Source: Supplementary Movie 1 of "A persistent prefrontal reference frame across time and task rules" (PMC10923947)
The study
The authors image neurons in the medial prefrontal cortex of freely moving mice over several weeks, using a head-mounted 1-photon microscope and an implanted GRIN lens, and ask how activity during a learned task compares between days. In an M-shaped maze (arms 40 cm), the mouse sniffs one of two odours (vanilla or coconut) at a port in the central stem, then runs to the left or right side arm, where the correct choice earns a food pellet.

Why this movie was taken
It illustrates the task and the raw and processed recordings. The same Thy1-GCaMP6f mouse is shown on day 1 (top row) and day 24 (bottom row), two separate sessions. Left: behaviour camera. Middle: motion-corrected fluorescence video; GCaMP6f, mainly in layer 5 pyramidal neurons, brightens when calcium rises. Right: neuronal calcium signal extracted by software, with background removed. All panels are greyscale. Imaging was at 20 frames per second; playback speed and scale are not given, and no clock is printed.

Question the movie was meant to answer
What do the mouse's behaviour and the prefrontal calcium signals look like during the task in each of the two sessions?

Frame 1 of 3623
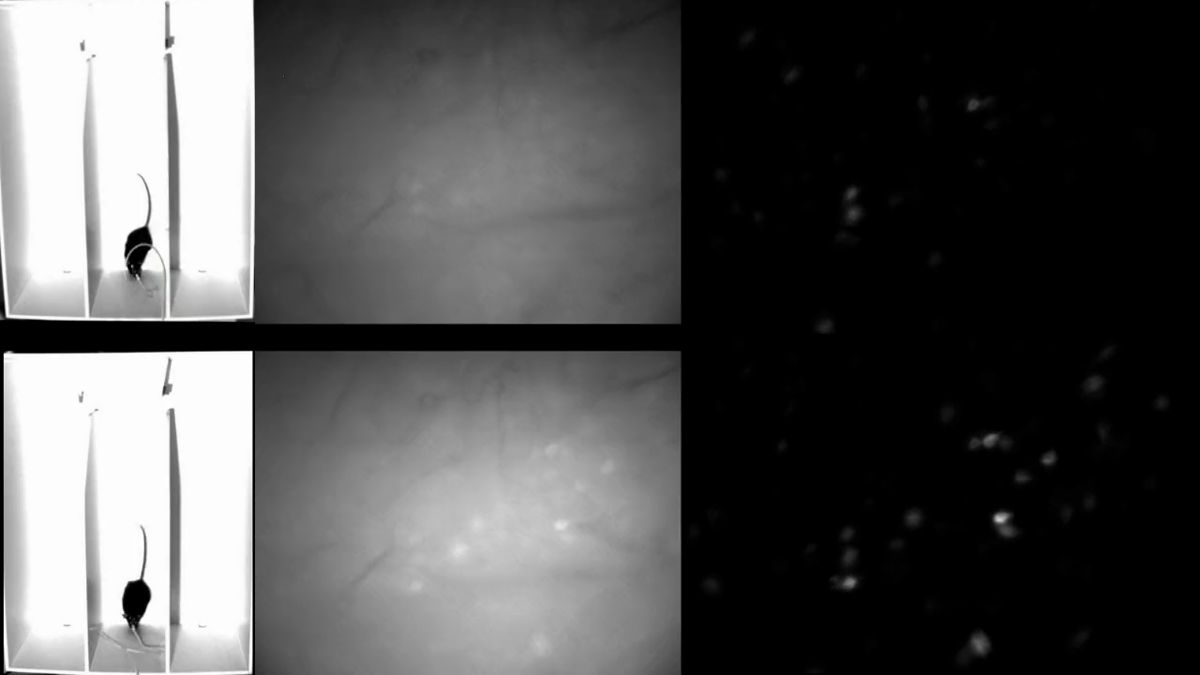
Medial prefrontal cortex helps link a cue to the action it calls for, and here a mouse must turn an odour sampled in the central stem into a left or right run for food. The cells followed are mainly layer 5 pyramidal neurons, which integrate local and long-range input and send the cortex's output to subcortical and other cortical targets. When they fire, calcium enters through voltage-gated channels and GCaMP6f brightens within a fraction of a second, then fades more slowly, so each flash reports a recent burst of spikes rather than single spikes. The experiment asks whether task activity in this population holds or shifts over 24 days.

In both sessions the mouse now stands in the central stem with its head toward the closed end, probably at or near the odour port; sniffing itself cannot be resolved. Dark blood vessels follow nearly the same pattern on both days, so the lens views the same patch of tissue. Activity is sparse: a few scattered somata are dimly active on day 1, while more and brighter ones are active on day 24. Several occupy matching places, so they may be the same neurons. One instant, with unknown display scaling, cannot show that activity has increased with time.

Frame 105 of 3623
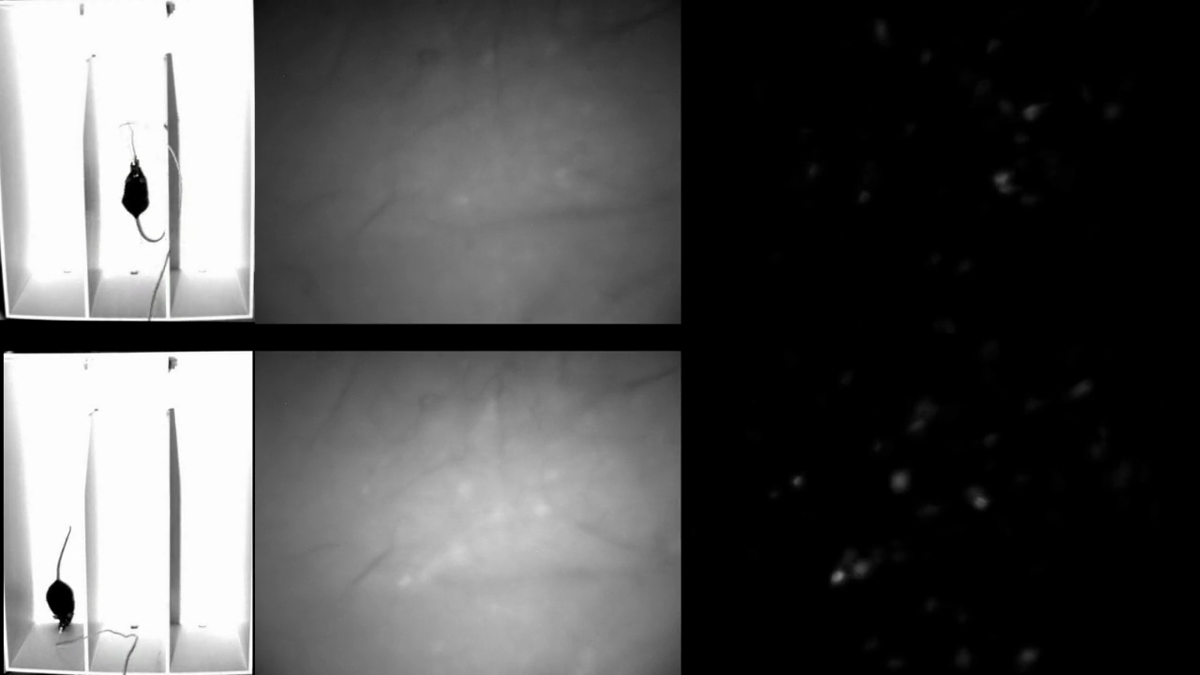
On day 24 the mouse completes the action part of a trial: it turns away from the port, runs up the stem, enters the left arm and reaches its closed end, where food would be delivered. Doors shutting off both side arms swing open during the port stay, around frame 24 in both sessions, so the choice is free. The day 24 mouse leaves almost at once, but on day 1 it stays about 75 frames longer and is only now running up the stem, so the rows show different task phases. The frames show neither the odour nor a pellet, so whether the choice was correct is unknown.

The active population changes with behaviour. On day 24, the neurons bright at the port fade as the mouse runs, and a partly different group brightens at the arm end. On day 1, cells active at the port dim and others brighten around departure, one at the position of a day 24 cell that was bright at the port. Such turnover would fit neurons tuned to task phase, place or movement, but one run cannot separate these.

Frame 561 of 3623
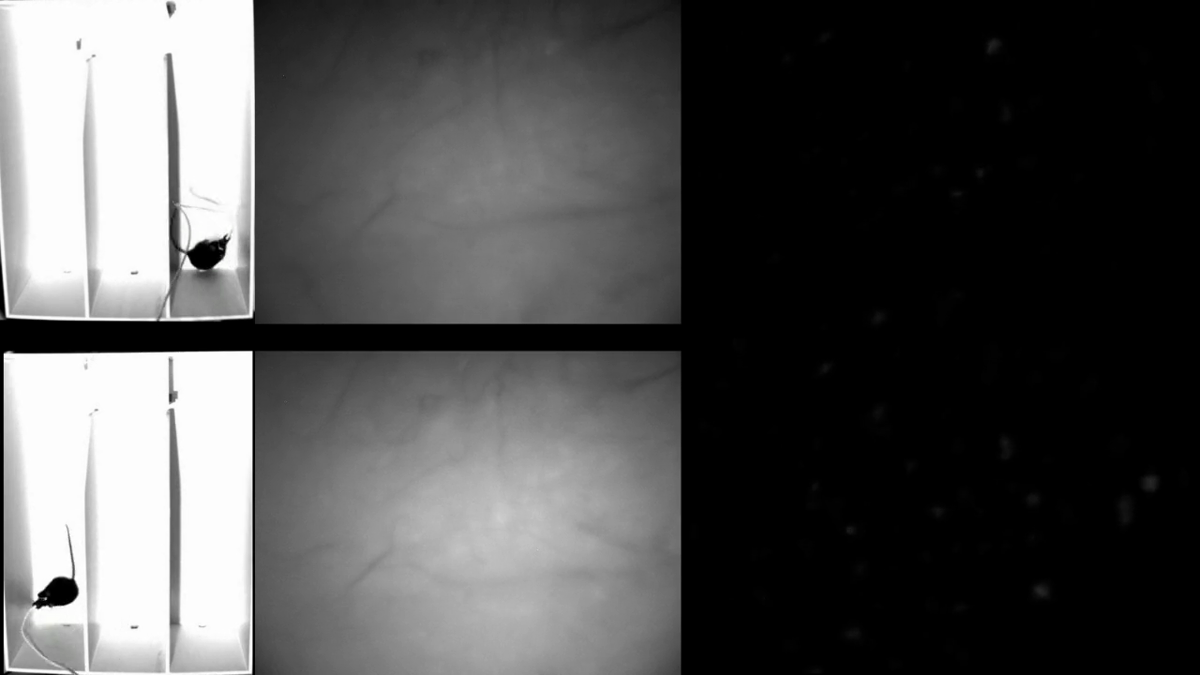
The prefrontal population fires a burst on reaching the arm end and then quiets, in both sessions. On day 1 the mouse finishes its run in the right arm, opposite to the left arm chosen on day 24. Yet several of the brightest arrival cells lie at the same positions on both days, so they are probably the same neurons (pattern correlation about 0.7, against 0.2 when the maps are deliberately shifted). They therefore signal reaching an arm end, or expecting food there, more than a particular arm. Most cells then dim within about 100 frames of arrival while the mouse stays head-down, probably eating, though no pellet is visible.

GCaMP6f fades within about a second, so such a long dim spell reflects sparse firing rather than lingering calcium decay. The quiet is not complete: small, changing sets of cells still flash, and late in the pause somewhat more brighten in both sessions, which also argues against bleaching. In each session the mouse then begins to turn, with only scattered dim cells active. The late rise could reflect preparation to leave, but one pause per session cannot show this.

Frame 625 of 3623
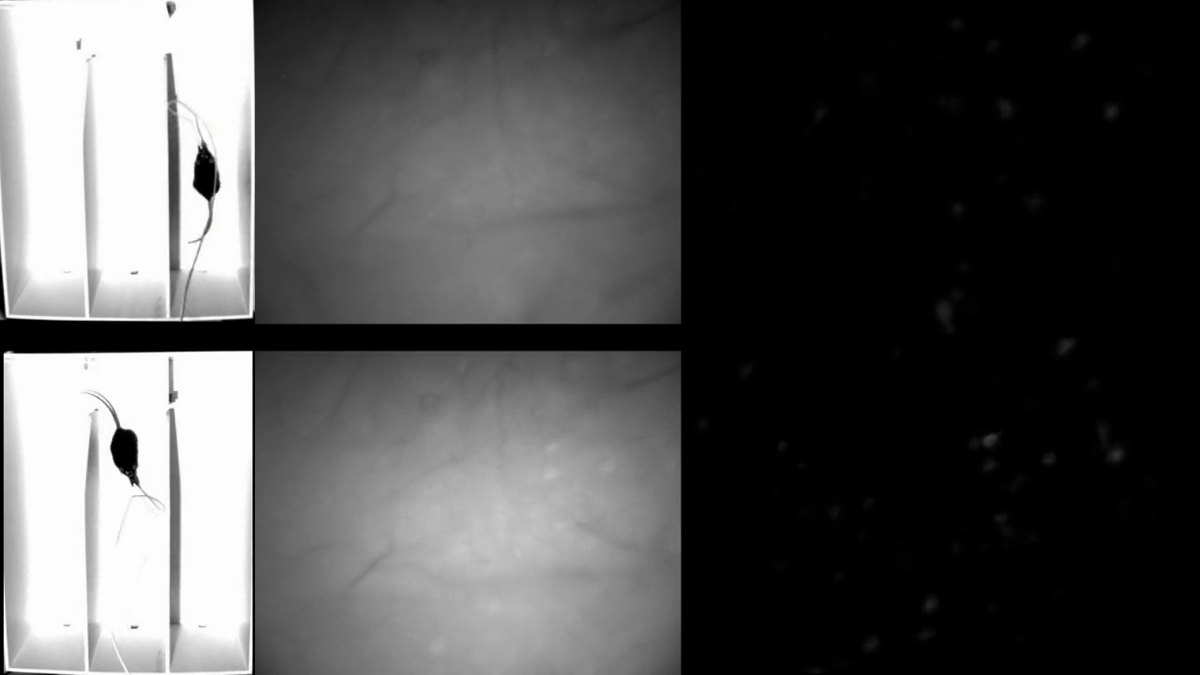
The prefrontal population becomes active again as the mouse moves off after its pause, most clearly on day 24. There the mouse runs back along the left arm, rounds the corner into the central stem and heads toward the port. Different neurons brighten in turn: one soma leads as the mouse leaves the arm end, a neighbour and a distant cell are brightest near the corner, and then a wider group lights up as it enters the stem. The first cells fade meanwhile. Some of these somata also stand out in the raw fluorescence, so the flashes are not merely products of extraction.

On day 1 the mouse turns but lingers, then starts up the arm late, and its cells brighten only modestly. This run precedes any new odour sample at the port, so an odour is unlikely to drive the activity; place, turning, speed or anticipation of the next trial could.

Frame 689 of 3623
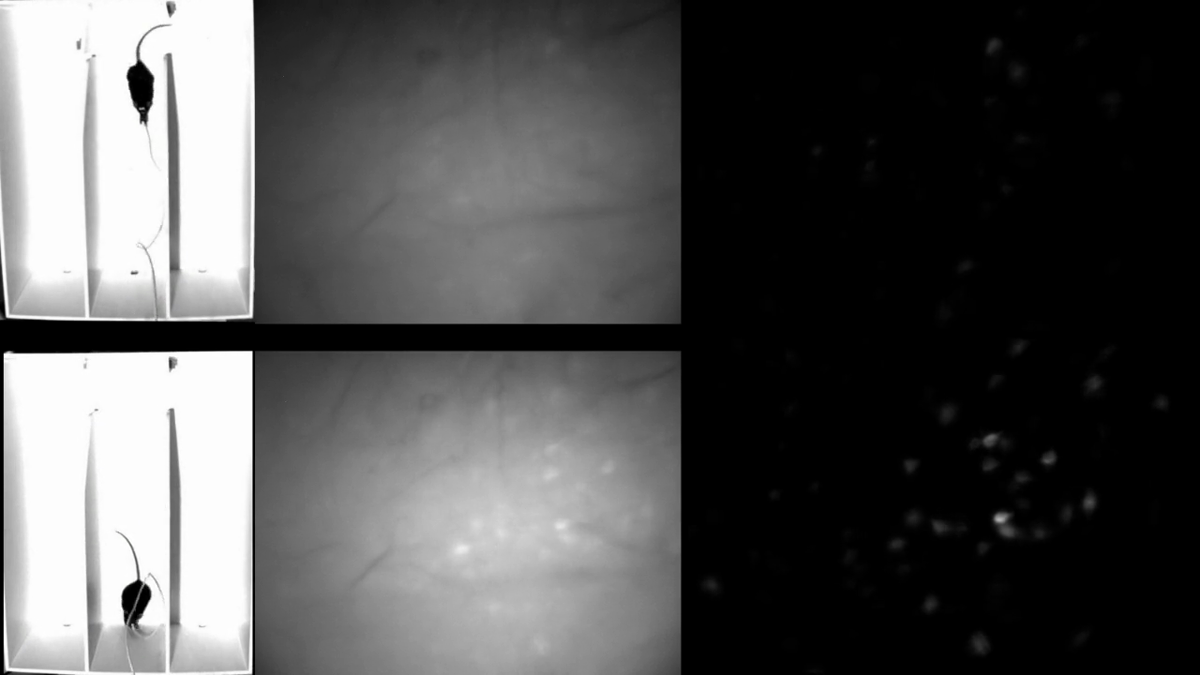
On day 24 the prefrontal population climbs back to about its level at the movie's start when the mouse returns to the port and holds its head there, and largely the same neurons are active (pattern correlation 0.93 with the first port stay). A reusable port group is therefore re-engaged, although membership shifts: one cell flashes only during the approach, and others peak on arrival and fade as more are recruited. The brightest somata also stand out in the raw fluorescence, so this is real calcium entry, probably from repeated firing because GCaMP6f would otherwise fade.

The mouse is nearly still, so stillness alone does not explain the earlier quiet at the arm end. Both side-arm doors are shut behind the mouse and then reopen while it stands at the port. Odour sampling, expectation, the doors or preparing the choice could all drive this activity, but odour onset is not shown.

On day 1 the mouse leaves the right arm, crosses the stem entrance toward the left arm, whose door is shut, then turns in. Different cells brighten modestly, but it has not reached the port, so the sessions still differ in task phase.

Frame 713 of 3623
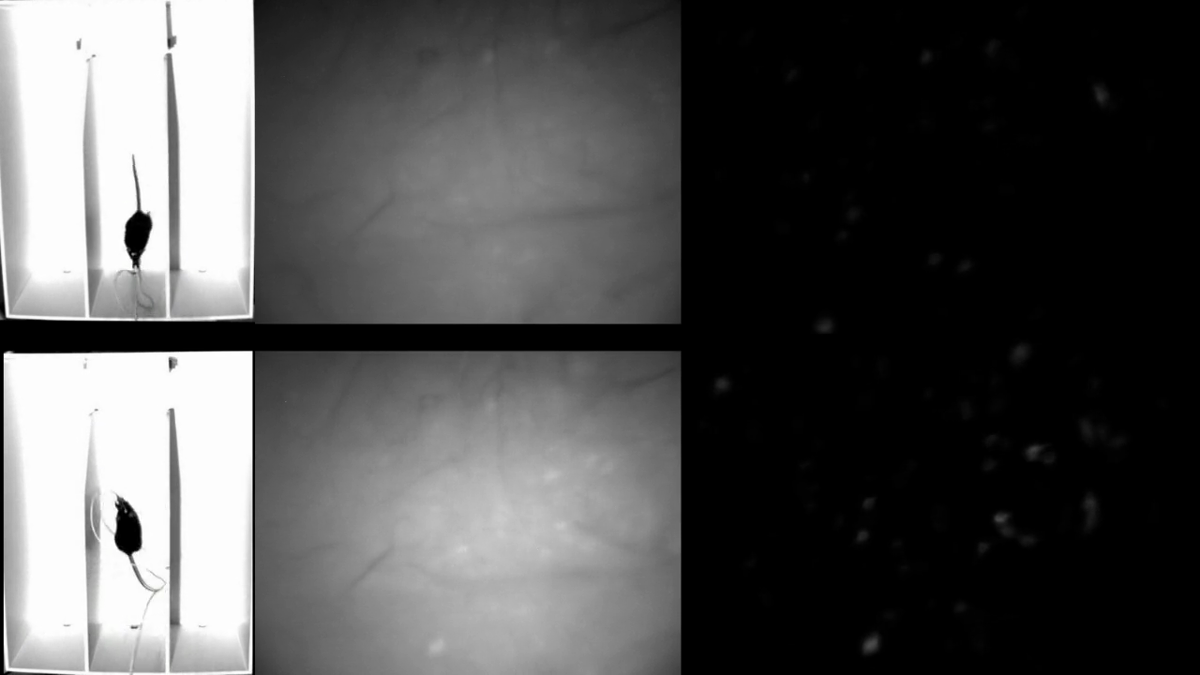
The large group of prefrontal neurons that fired at the port on day 24 disbands as the mouse turns away and starts back up the stem. Most of the group is still bright as the turn begins and fades over the turn and departure. Because GCaMP6f decays slowly, their firing probably dropped before the fluorescence did. A few somata in the cluster stay active, while others come up as the mouse heads out, including a distant one that is also clear in the raw fluorescence. The handover suggests a shift from sampling to action, but turning, position or running could equally drive it. The arm choice has not yet been made.

On day 1 the mouse runs down the stem and reaches the port. Here too activity passes between cells: one soma brightens during the run and stays lit, and another appears near arrival. No broad cluster has formed, but on day 24 more cells joined after arrival, so it is too early to call this a difference between days.

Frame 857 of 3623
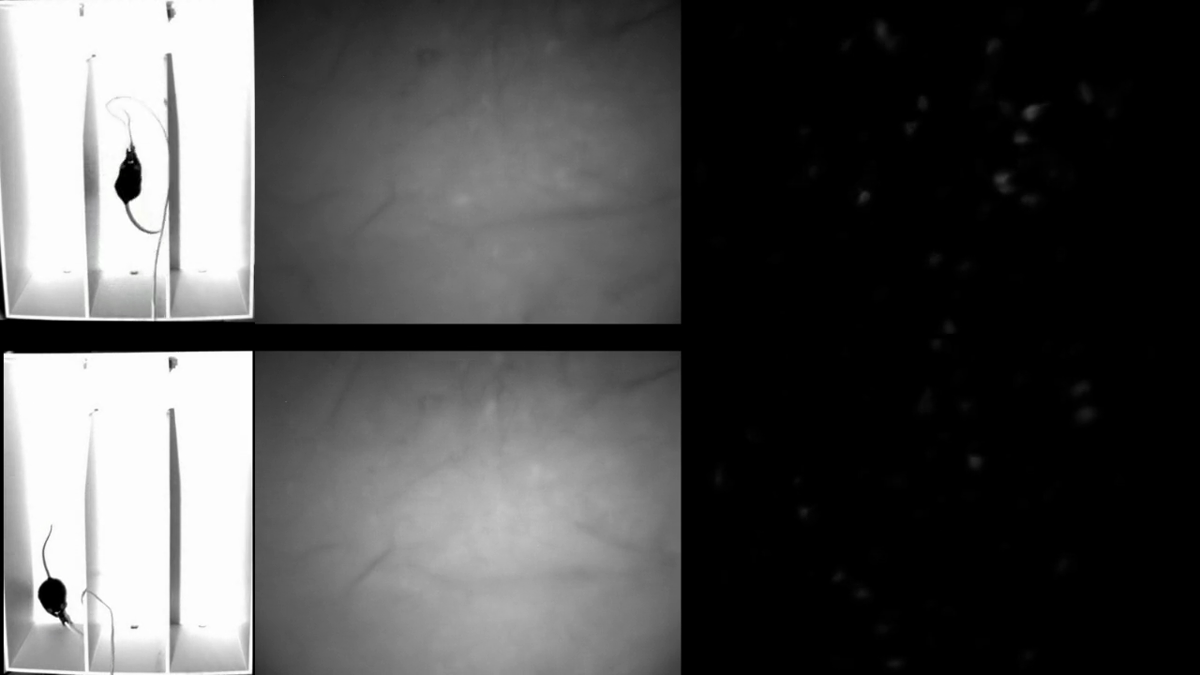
On day 1 the prefrontal population also has a recurring port state. About 13 cells are bright on average through the long port stay, as many as at arm arrival, and they are largely those of the first day 1 port stay (pattern correlation 0.93), though individual cells take turns. Another group of neighbours then rises as the mouse turns and starts up the stem, the step where the day 24 group was last seen. Many lie almost where day 24 cells were bright at departure, so some are probably the same neurons. This suggests a task-linked pattern that persists across sessions, but the match is partial: a distant cell bright on day 24 is not evident here. Place and running direction also match, so odour or choice coding cannot be isolated.

On day 24 the mouse again runs into the left arm. The neurons that fired at its first arrival fire again (correlation 0.94), then most fade while it stays head-down, repeating the earlier arm-end quieting. Arrival activity and the lull that follows therefore both recur, which makes chance less likely, but eating and trial completion remain unseparated.

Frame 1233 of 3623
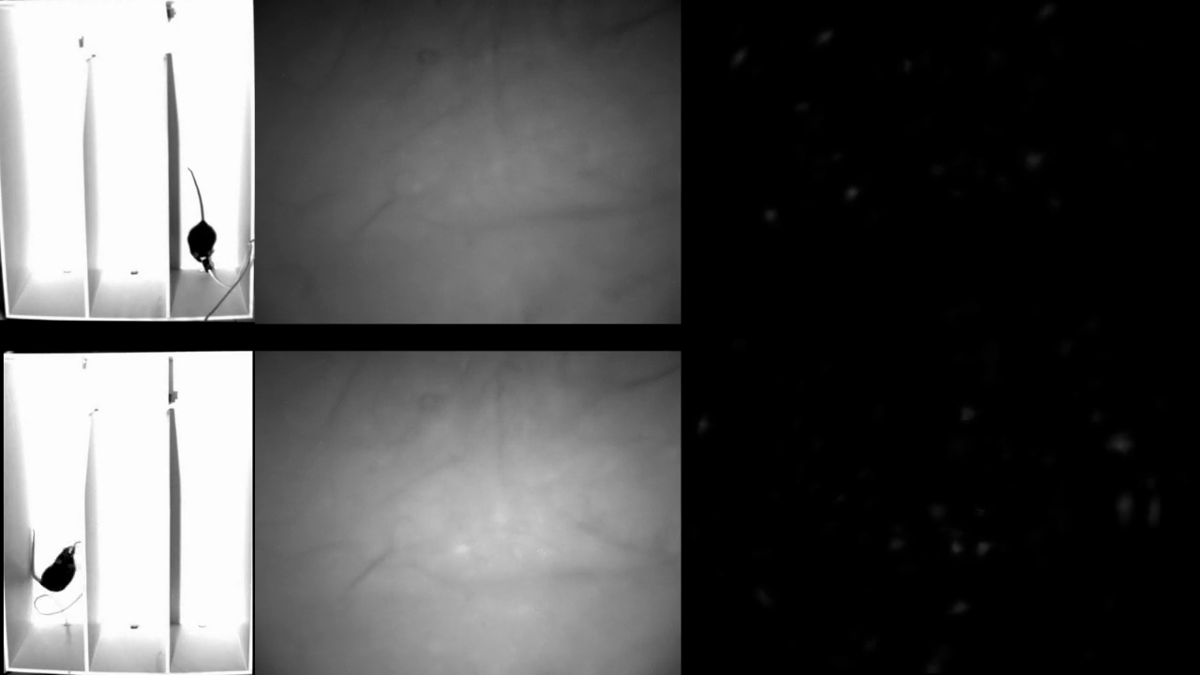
The prefrontal population goes quiet at the arm end for a second time in both sessions, so this looks like a recurring state of the task. On day 1 the mouse runs back into the right arm. The soma that flared at its first arrival flares again just after this one, clear in the raw fluorescence, within nearly the same arrival group (correlation 0.95). While the mouse stays head-down, only a few changing cells flash.

On day 24 the decline is interrupted. About 100 frames after arrival a dozen cells, mostly not the arrival cells, brighten together while the mouse is still head-down, clear in the raw fluorescence. The burst coincides with the opposite arm's door closing and precedes a small shift of posture, after which the population stays quiet. The door could have drawn attention, or the mouse may only then have begun to eat; neither is shown.

Activity later begins to return before any turn is visible on day 24, and a broader, partly different set is active once the mouse turns to leave. This fits preparation to leave. However, scattered cells also come up on day 1 while the mouse remains in place, so a late rise does not by itself signal departure.

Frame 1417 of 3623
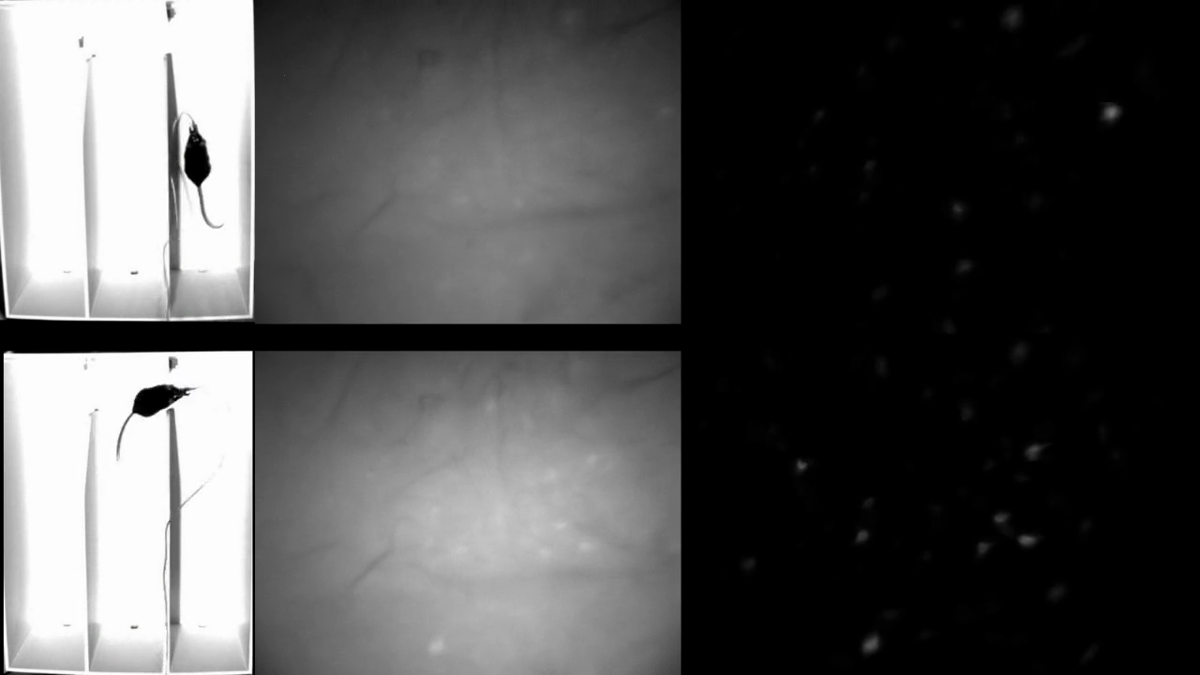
The prefrontal population on day 24 builds up at the port again, and this time the mouse goes on to head toward the right arm instead of the left. Activity is modest on the way down the stem. A cluster brightens after arrival, peaks during the stay and is still partly lit as the mouse turns away. The amount of recruitment is therefore not specific to trials that end on the left, but its membership differs: two cells strong in earlier port stays are weak, others join, and the pattern matches those stays less (correlation about 0.7) than they match each other (0.93). It also lies closer to the day 1 port stays, which preceded right runs. Odour or choice could shape the set, though one trial cannot show it.

One distant soma, clear in the raw fluorescence, is bright as the mouse nears the corner out of the left arm and again at the junction as it turns right. It could follow turning, heading or place near the junction.

On day 1 the mouse lingers for most of the interval, so the earlier scattered rise did not signal imminent departure. More cells become active once it runs up the arm, led by a soma that had flashed dimly during an earlier turn in place.

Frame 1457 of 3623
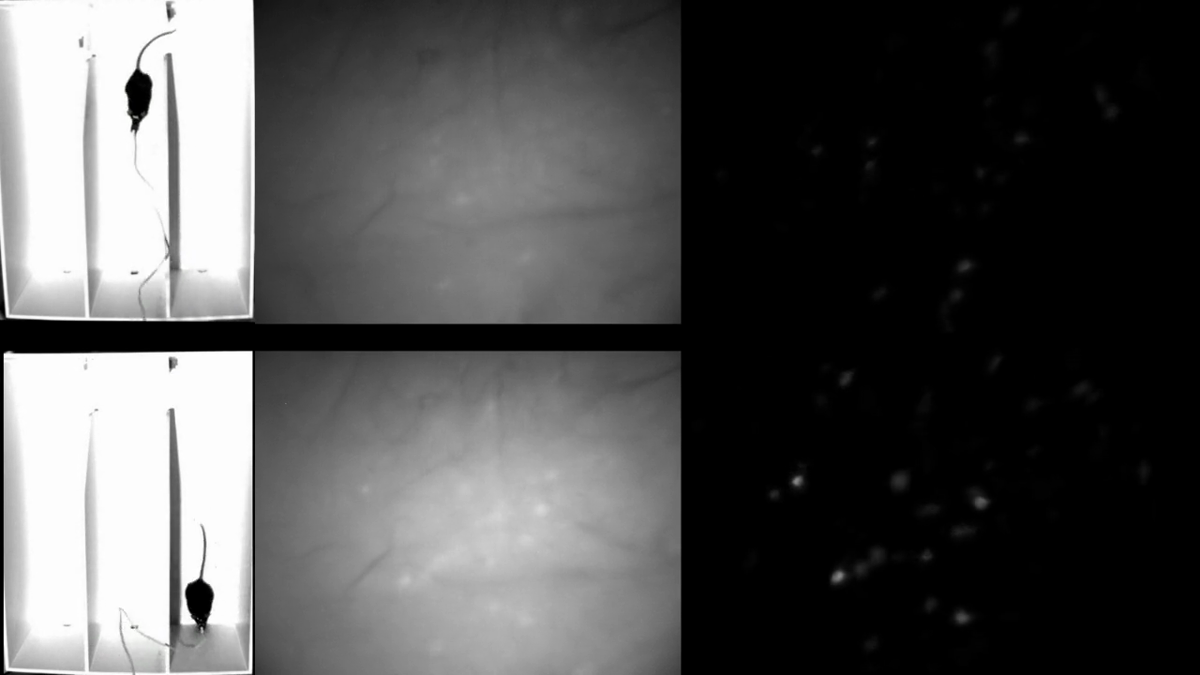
Neurons in the prefrontal population hand activity on to one another along the run, and one gives a clear match between days. On day 1 the mouse leaves the right arm, and the soma that led during the run up fades. A distant soma is brightest as the mouse nears and rounds the corner, clearly enough to show in the raw fluorescence, and fades as it enters the stem. It lies almost where the day 24 junction cell lies, so it is probably the same neuron. The turns are in opposite senses in the two sessions, so turning to one particular side cannot explain it; place near the junction or turning in general fits better.

On day 24 that cell fades after the turn while the mouse runs down the right arm. Other somata brighten mid-arm. Near the closed end the arrival neurons come on, the same ones that fired at both left-arm arrivals. Since the arm is now the opposite one, they follow reaching the food end rather than one place on the maze; expected reward or slowing to a stop could drive them, and no pellet is visible. It is too early to judge the arm-end quieting.

